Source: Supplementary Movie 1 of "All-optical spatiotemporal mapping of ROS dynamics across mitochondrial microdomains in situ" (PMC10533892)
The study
The authors combine a light-driven superoxide generator, KillerRed, with a hydrogen peroxide biosensor, HyPer7, each targeted to chosen mitochondrial compartments, to follow reactive oxygen species (ROS) in living cells.

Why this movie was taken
It shows the basic single-spot stimulation experiment, with both proteins in the mitochondrial matrix of HEK293T cells (cell line taken from the matching figure). Left panel: KillerRed, grayscale. Right panel: the same field in HyPer7 (488 nm excitation), shown in a purple-to-yellow colour scale; HyPer7 signal rises when the sensor is oxidised. The red circle on the left marks the fixed stimulation spot. By the methods, 1.5-3 min of baseline is followed by two 5 s pulses of 561 nm light at that spot, each followed by 8-10 min of recording; exact pulse times are not printed. Frames are 5 s apart; the clock runs from 00:00 to 20:00 min. Scale bar 5 µm. No drift or bleaching correction was applied.

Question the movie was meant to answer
How do KillerRed and HyPer7 signals and the mitochondria behave over time, near the spot and farther away in the cell?

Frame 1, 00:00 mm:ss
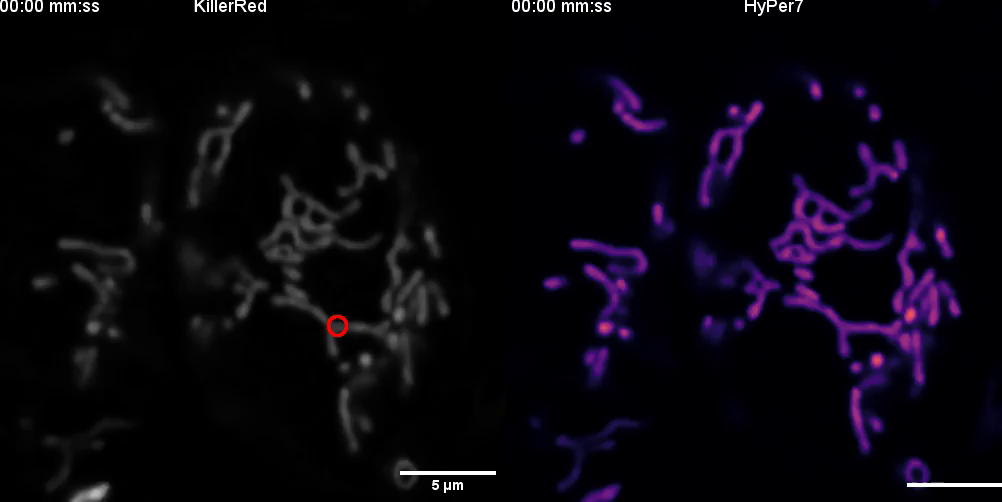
These HEK293T mitochondria are in their resting state, with respiration leaking some electrons to oxygen as superoxide. From other work, matrix SOD2 converts superoxide to hydrogen peroxide, and peroxiredoxins fed by thioredoxin and NADPH quickly remove it. HyPer7 senses what escapes: peroxide forms a disulfide in its OxyR domain, raising its 488 nm-excited signal, and the thioredoxin system reduces it again.

KillerRed and HyPer7 outline the same organelles, as expected for two matrix proteins. The mitochondria range from branched, looped tubules to separate rods, rounded bodies and a small ring. The target lies at a three-way tubule junction, between a central meshwork and a cluster of shorter mitochondria, so a 561 nm pulse should make superoxide inside one matrix segment. The experiment asks whether oxidation stays there, spreads through connected matrix, or reaches separate mitochondria, and whether their shape changes.

HyPer7 is moderate along most tubules and no higher at the target than in its neighbours, consistent with an unstimulated baseline. Several brighter bodies are also bright in KillerRed, so they probably hold more protein or greater thickness in focus rather than more peroxide; single-excitation intensity cannot separate these. Apparent gaps may also be tubules leaving the focal plane, so true matrix continuity remains unproven.

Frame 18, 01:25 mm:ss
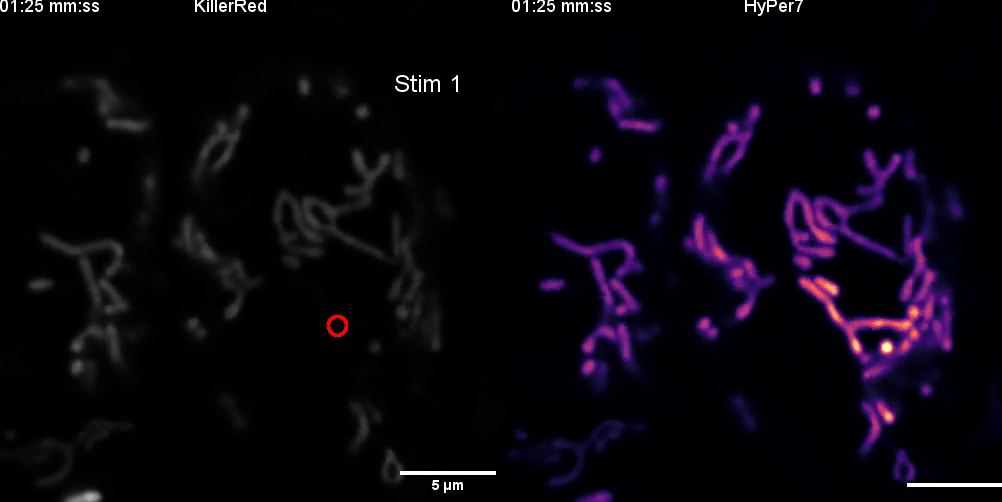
The first pulse, between 01:20 and 01:25, has driven the targeted mitochondrion into strong matrix oxidation. Excited KillerRed passes electrons to oxygen, and SOD2 probably converts that superoxide to peroxide faster than peroxiredoxins clear it. HyPer7 roughly doubles along every visible arm of the target while KillerRed there falls by more than 90%, so extra thickness or protein cannot explain the gain; a matrix pH change could contribute.

KillerRed is lost micrometres beyond the spot along the target, which fits a continuous matrix through which the protein diffused during the 5 s pulse. Mitochondria that look separate lose part of theirs in the same step: about a third in the central meshwork and branched neighbour, but only about a tenth far away. A loss that grades with distance points to scattered or out-of-focus light. The nearby rounded body and short rods brighten too, and stray light or hidden connections explain that better than peroxide crossing the cytosol, which in HEK293 cells acts as a strong peroxide sink [PMC13158620]. HyPer7 rises slightly in the meshwork and barely far away.

Before the pulse, the meshwork opened into loops without a HyPer7 surge, so remodelling alone does not oxidise the matrix. The target tubule has not fragmented.

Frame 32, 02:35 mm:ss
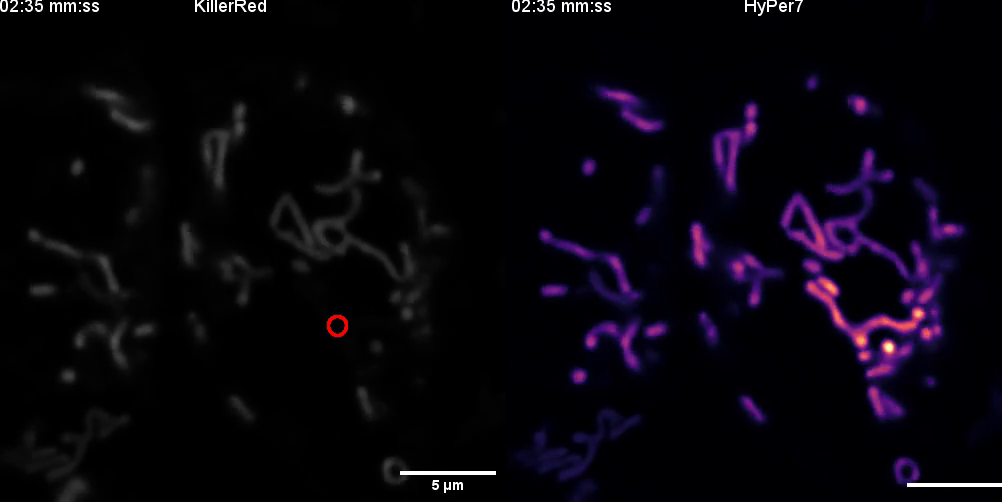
The targeted mitochondrion stays oxidised for over a minute after the pulse, and recovery has only begun. HyPer7 remains highest along its arms and in the nearby rounded body, dimming only slightly. Its KillerRed is almost all bleached, so little new superoxide should be made there. The lingering signal probably reflects slow thioredoxin-dependent reduction of the sensor, perhaps with peroxide still leaking from a stressed respiratory chain. Bleaching or focus could also cause part of the small decline.

KillerRed does not return to the target, although a meshwork fragment now lies close to its upper tip. Matrix mixing by fusion would have brought in unbleached protein, so these neighbours probably remain separate, and no wave of oxidation spreads into the distant network.

The target's long arms persist, but its short lower arm becomes a rounded end beside a small bead, suggesting local constriction or tilting out of focus. Unstimulated mitochondria also move and rearrange, so this cannot be assigned to oxidation.

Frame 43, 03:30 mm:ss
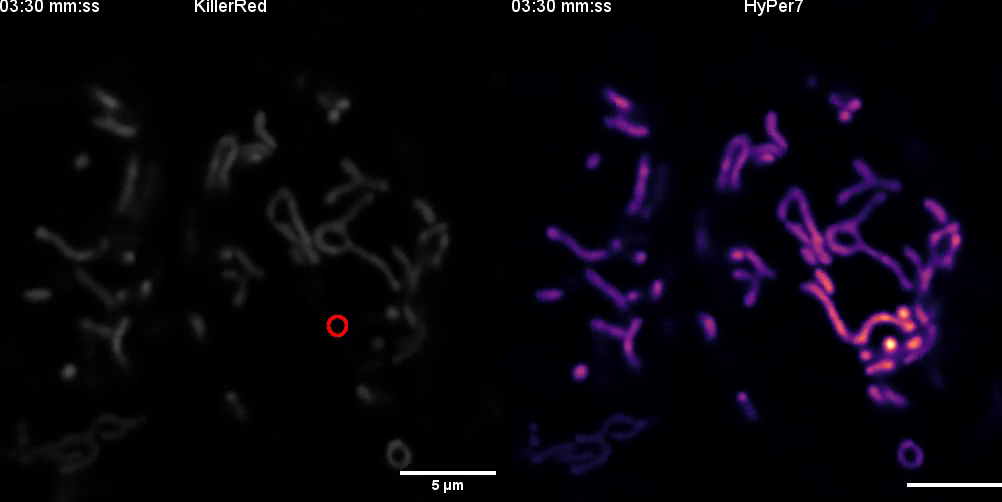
The targeted mitochondrion remains strongly oxidised about two minutes after the pulse while its shape is remodelled. HyPer7 falls only modestly along its long arms, so sensor reduction is still slow, or some peroxide production continues. One arm bows into an arc around the rounded body, probably pulled by motors or neighbouring contacts. The short lower arm has shrunk back to the bend, leaving a bright bead beside it; this fits fission, though a connection out of focus is possible.

A KillerRed-retaining tubule settles beside the oxidised cluster but keeps lower HyPer7, and the meshwork tip still brings no KillerRed into the target. Close contact has therefore not produced detectable matrix mixing. The rounded body keeps faint KillerRed, so its earlier loss was partial.

Far from the spot, one mitochondrion briefly draws out a thin thread, then appears as a thicker tubule, and a long neighbour separates into pieces. Neither shows a HyPer7 surge, so the reshaping near the target need not be caused by oxidation.

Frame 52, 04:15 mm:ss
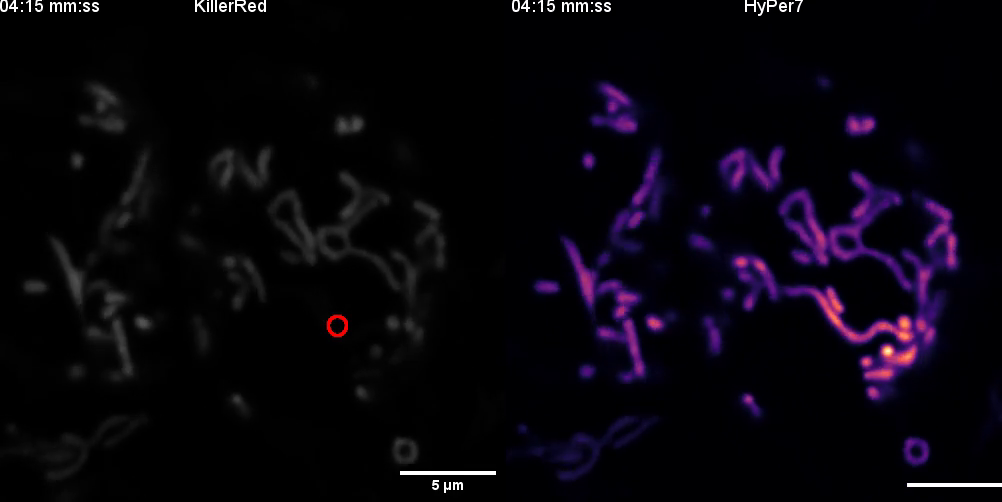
The oxidised mitochondrion and a separate branched neighbour now reach toward each other, and the contact lets us test whether their matrices mix. Within about ten seconds the target's upper arm sends out a thin process; by 03:50-03:55 the neighbour extends a thin arm of its own, which reaches past the process and then shortens to abut it. From about 03:55 a clear bridge remains. Motors could be pulling on both partners.

KillerRed shows which part belongs to whom: the neighbour's arm carries it right up to the junction, while the target's side carries almost none. None appears in the target, and HyPer7 shows no gradient spreading into the neighbour from the junction. This favours tethering without detectable matrix fusion, though a narrow neck could slow exchange.

HyPer7 in the target stays high. Its curved arm relaxes from around the rounded body, and the bleached, oxidised rod near its upper end slides alongside it, probably another part of the originally exposed matrix. Distant mitochondria also realign extensively without a general HyPer7 surge, so this motility does not require local oxidation.

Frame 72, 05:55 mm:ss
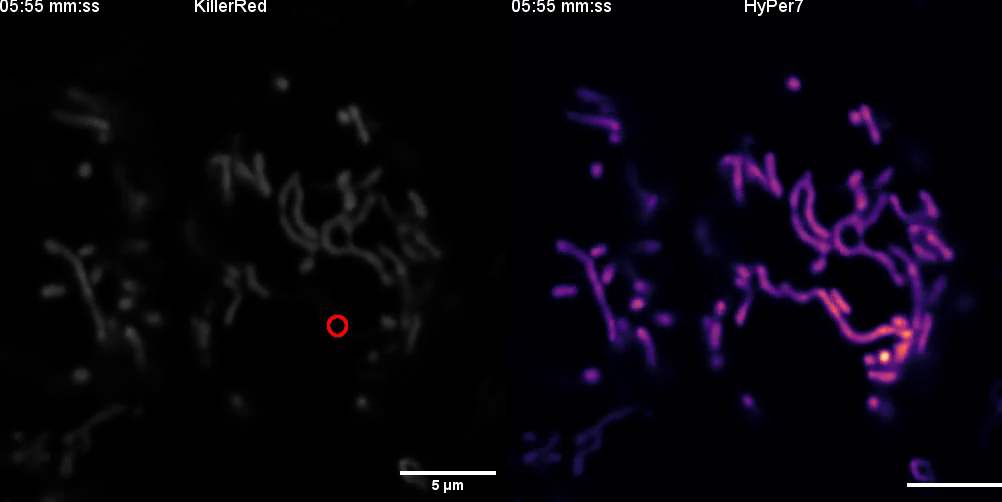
The targeted mitochondrion keeps its bridge to the branched neighbour for another 100 s, and this longer contact strengthens the case for tethering over matrix fusion. The neighbour retains KillerRed, including in the arm that now lines up nearly end to end with the target's process, while the target side shows no recovery. HyPer7 still drops from the target to the neighbour. Outer-membrane attachment could explain this; in other cells, touching mitochondria can also share membrane potential without exchanging matrix protein [PMC3981180]. The label cannot distinguish these from simple contact. The bridge bends late in the interval, so it is probably under less tension.

Sensor recovery is slow but real: by 05:55 HyPer7 along the target's long arm has lost about 40% of its pulse-driven rise. The meshwork and distant mitochondria do not dim over the same time, so bleaching alone is a poor explanation. The rounded body stays brightest.

Unstimulated mitochondria keep remodelling. A long distant tubule fades in both HyPer7 and KillerRed within about 35 s, so it probably left the focal plane rather than becoming reduced, and a curved neighbour later resolves into short pieces. The central meshwork shifts its branches without strong oxidation.

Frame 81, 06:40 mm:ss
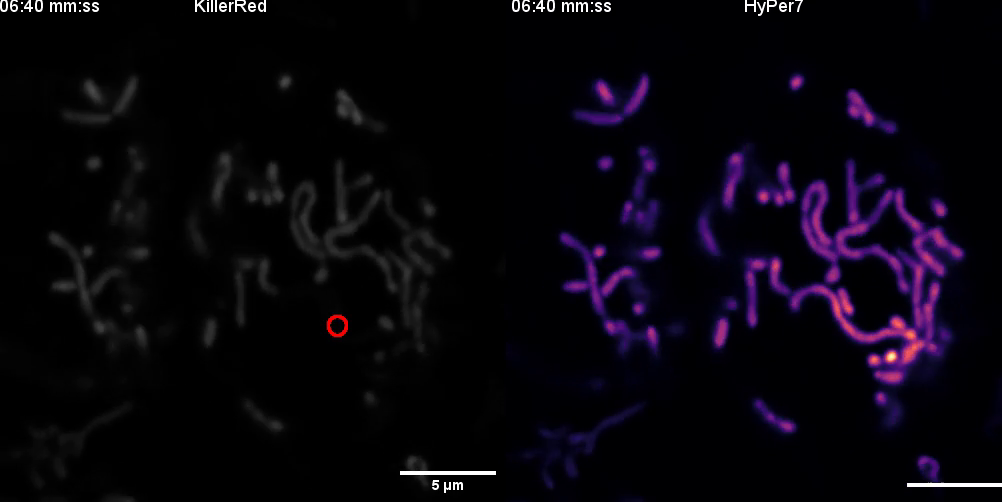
The targeted mitochondrion now appears to let go of its branched neighbour, and the way they part supports tethering over matrix fusion. Between about 06:30 and 06:40 their bending bridge gives way to a narrow gap near the KillerRed boundary. The neighbour keeps its KillerRed-bearing arm, while the oxidised, bleached end recoils into a short hook. After more than two and a half minutes of contact, neither partner shows clear matrix mixing. A very thin neck or one out of focus could still link them.

Mitochondria that kept their KillerRed also remodel. The meshwork's ring opens by about 06:15, and a straight branch then extends from it. A folded mitochondrion nearby resolves into a rod and a row of beads, probably by constriction or fission, although tilting in depth could contribute. Neither shows a HyPer7 surge, so local oxidation is not needed for these changes.

HyPer7 remains high in the target and highest in the rounded body, so recovery is still slow.

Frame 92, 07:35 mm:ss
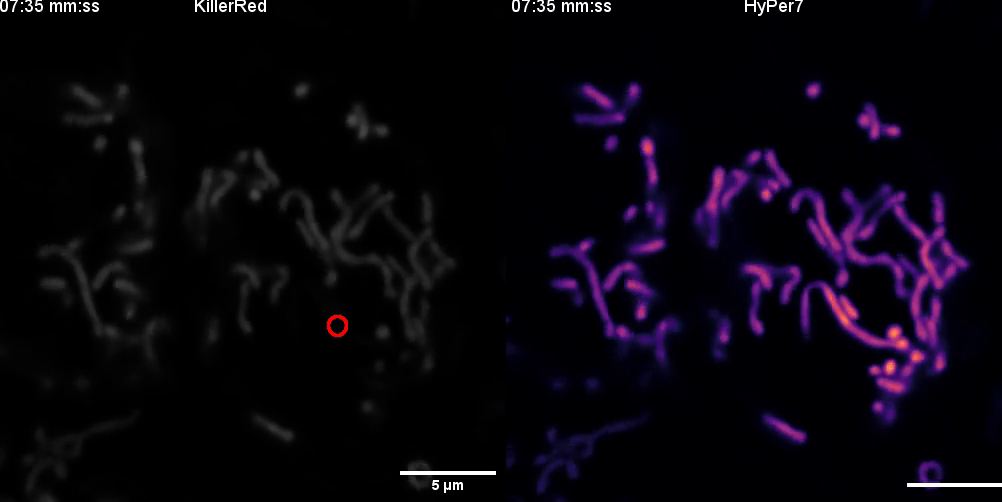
The targeted mitochondrion is now fully free of its branched neighbour, and its released arm is relaxing. The gap widens by 06:50, and over the next 25 s the free end swings back toward the stimulation spot and folds into an arch. It still lacks visible KillerRed while the neighbour keeps its own, so the earlier contact left no detectable matrix exchange. Recoil or a motor pulling the tip could both produce this movement.

HyPer7 remains raised in the target, with the thin free limb dimmer than the arm beside the oxidised rod. That may reflect thinner matrix rather than local recovery. The brightest rounded body dims only near the end, too briefly to establish sensor reduction.

In the central meshwork, a KillerRed-retaining loop opens between 07:00 and 07:10, probably by fission, leaving a hook beside a separate rod. The hook reaches toward the neighbouring beads by 07:25, then curls back without a lasting connection. No HyPer7 surge accompanies this, so ordinary remodelling continues beyond the oxidised matrix.

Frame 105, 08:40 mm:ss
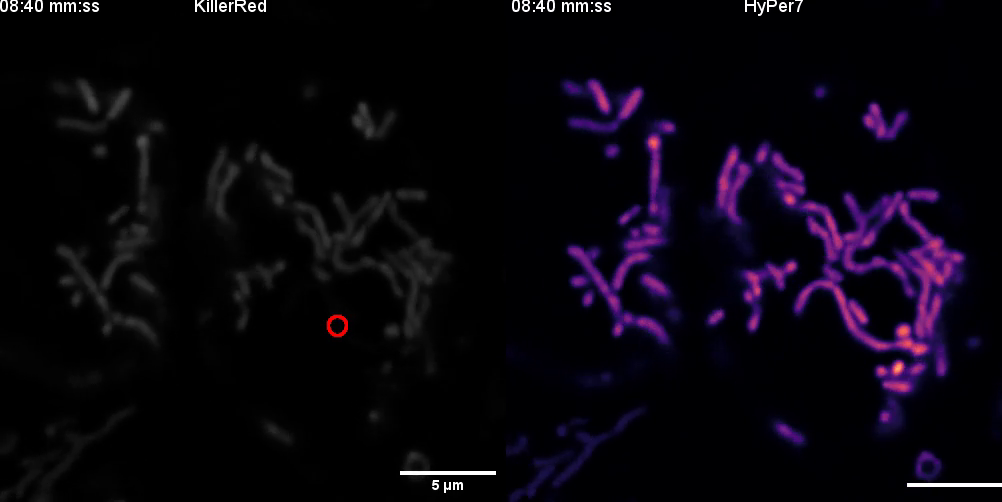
The targeted mitochondrion has now lost about half of its pulse-driven HyPer7 rise, more than seven minutes after the pulse. HyPer7 falls further along its long arm but stays about a third above the meshwork. Unstimulated tubules do not dim in step, so bleaching alone is a poor explanation. Thioredoxin-dependent reduction probably now outpaces oxidation of the sensor, though a focus shift could add to the fall. The nearby rounded bodies stay brightest, so recovery is uneven or they hold more sensor.

The target's folded free arm opens into a broader arch, and by 08:30-08:40 its crest meets the meshwork's lower tip. KillerRed stays on the meshwork side, so this brief contact shows no matrix mixing.

The meshwork hook, which earlier failed to hold the neighbouring beads, reaches them again by about 08:10 and stays in contact. Because both sides retain KillerRed, tethering and fusion cannot be distinguished. The branched neighbour becomes knobbly without a HyPer7 surge, possibly through constriction. A distant rod fades in both signals, probably by leaving focus.

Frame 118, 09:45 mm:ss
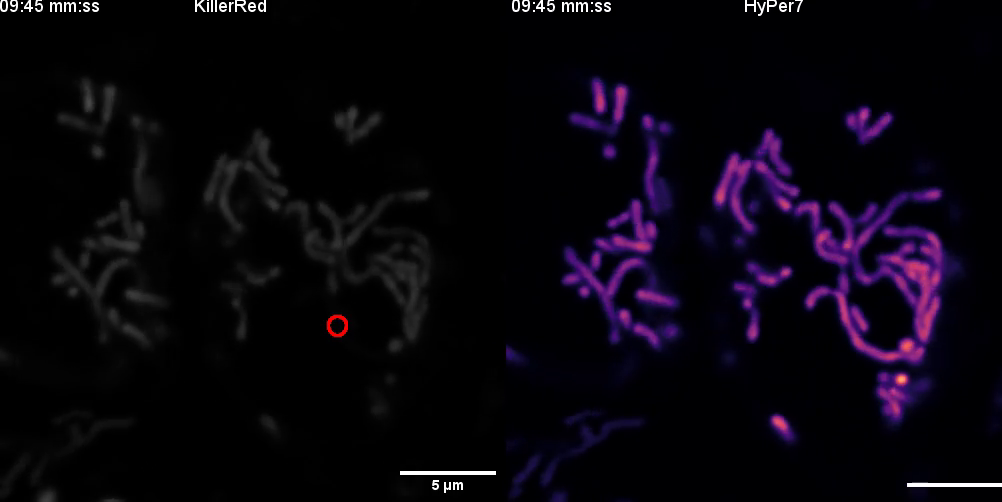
The targeted mitochondrion stays attached to the meshwork for about a minute, yet the two still keep separate matrix contents. The meshwork tip retains KillerRed as it settles on the target's arch, while the target shows no recovery of it. This contact is longer than the brief touch seen before, so it again favours tethering. The target's free limb draws into a short hook. HyPer7 along its long arm holds steady and stays clearly above the meshwork, so recovery has stalled for now, with no new oxidation surge; the rounded body and a neighbouring bead remain bright.

The branched neighbour, knobbly earlier, opens a gap at about 09:00-09:10, and its side arm then bends separately from the beaded stem. This strengthens the case for constriction leading to fission. In the meshwork, a descending branch swings away from a now-straight tubule by 09:25, suggesting detachment, while the hook folds toward a loop.

A distant rod shortens and brightens in both signals, so it has probably tilted through focus rather than become oxidised; the small ring loses both signals, probably by leaving focus.

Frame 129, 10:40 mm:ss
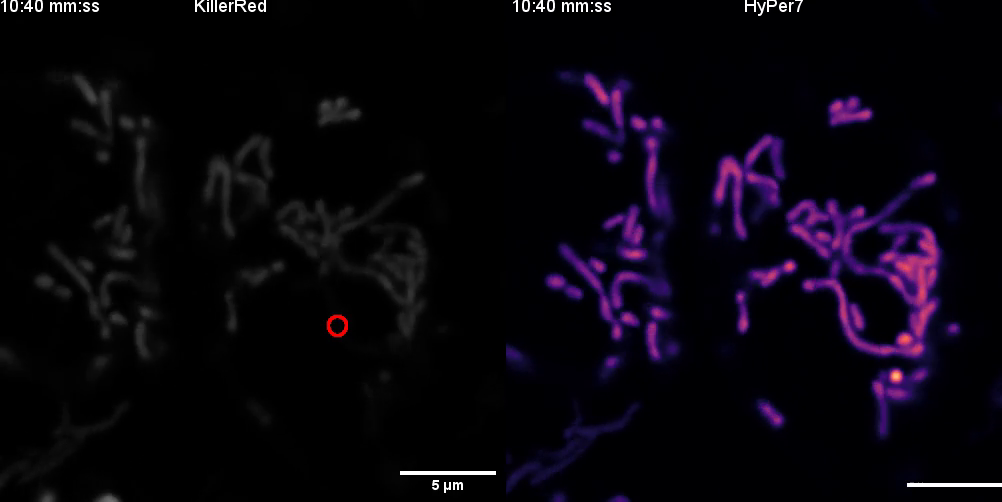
The targeted mitochondrion now appears to exchange matrix with a neighbour for the first time. The rounded body at its far end had kept KillerRed since the first pulse. Between 10:10 and 10:15 that KillerRed drops by almost half, then drains to about a third by 10:40, while faint KillerRed in the target's arm rises by about a quarter. The body's HyPer7 does not fall and other bodies keep their KillerRed, so bleaching or focus explains this poorly. Fusion through a narrow neck fits best, letting KillerRed leak into the bleached matrix.

The meshwork tip, in contact for about two minutes, still brings in no obvious KillerRed, so contacts differ. HyPer7 along the target's arm declines a little and remains above the meshwork, with about 40% of the first rise left. The lower bead stays brightest. The hooked free limb straightens into a stub facing the branched neighbour's detached side arm, across a small gap.

Other mitochondria remodel too. Between 10:20 and 10:40 the meshwork hook folds into compact loops and loses its contact with the neighbouring mitochondrion. Farther out, two rods meeting at their tips become a smooth hairpin, possibly by fusion. None shows a sustained HyPer7 surge.

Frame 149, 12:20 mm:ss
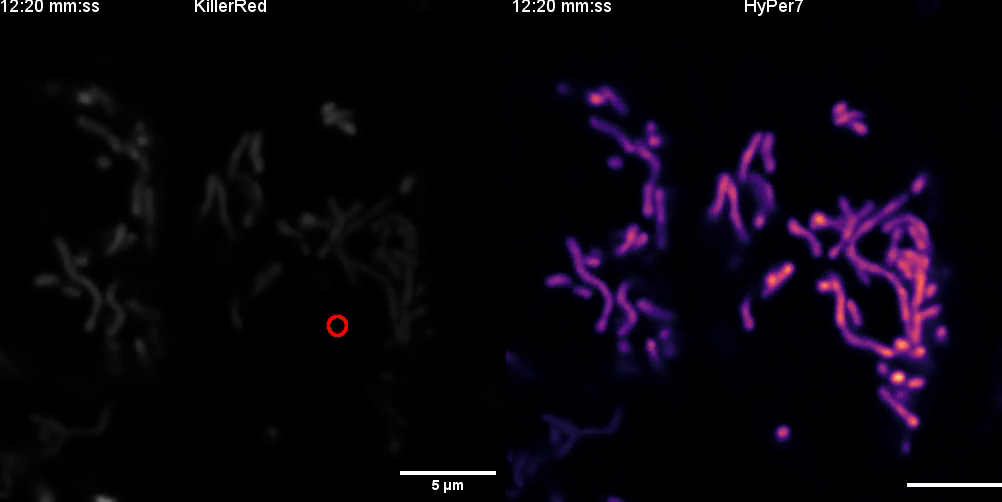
The second pulse, between 10:40 and 10:45, oxidises the targeted mitochondrion again. HyPer7 along its long arm rises by about 40%, against a doubling at the first pulse, but it starts higher and so peaks almost as high. The faint KillerRed left there disappears in the same step, so this small residual pool, probably topped up from the rounded body, could supply the superoxide. The smaller rise may reflect depleted KillerRed or a sensor already partly oxidised; tolerance is a less direct explanation. HyPer7 then falls quickly, losing more than half of the new rise by 12:20.

The branched neighbour and the cluster beside the target also gain HyPer7, while KillerRed nearly halves in the neighbour and meshwork. These look separate, so scattered or out-of-focus light exciting their own KillerRed explains this better than peroxide crossing the cytosol. Distant mitochondria lose little KillerRed and show no comparable rise.

The target's free end slides up against the meshwork, then curls away by 12:20, so that tether was reversible too. The meshwork loops unfold, and a side branch separates between 11:30 and 12:05, consistent with fission. A bright body there is bright in KillerRed as well, suggesting folded or thicker matrix.

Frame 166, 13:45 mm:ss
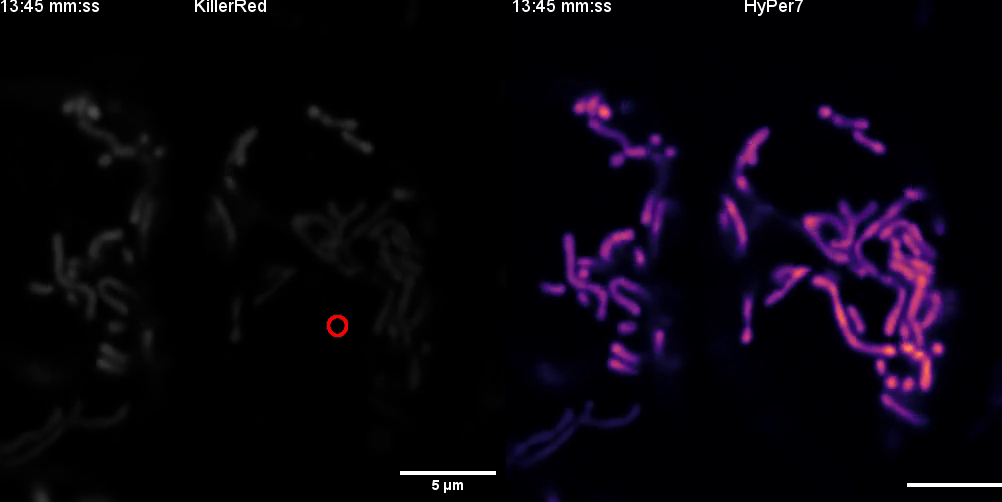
The targeted mitochondrion has stopped recovering nearly three minutes after the second pulse. The early fall in HyPer7 has given way to a plateau along its long arm, above the level before this pulse, so further sensor reduction is slow or some peroxide production persists. No KillerRed visibly returns.

Just beyond its upper end, the branched neighbour's detached side arm, now compact, bright and faint in KillerRed, unfolds into a narrow hairpin, and its tip comes nearly end to end with the target by 13:30-13:45. Its HyPer7 dims as it opens, so folding probably explained much of its brightness, although some sensor reduction after the pulse could contribute. KillerRed still stops at this boundary, showing no matrix mixing.

The meshwork draws its side branches into a closed loop by 13:30, through fusion or simple overlap; KillerRed on both sides prevents a mixing test. Farther out, one hairpin separates at its bend into parallel rods by 12:50, consistent with fission or tilting. Another opens after 13:15, and its arms then realign lengthwise. None shows a HyPer7 surge, so remodelling still does not track oxidation.

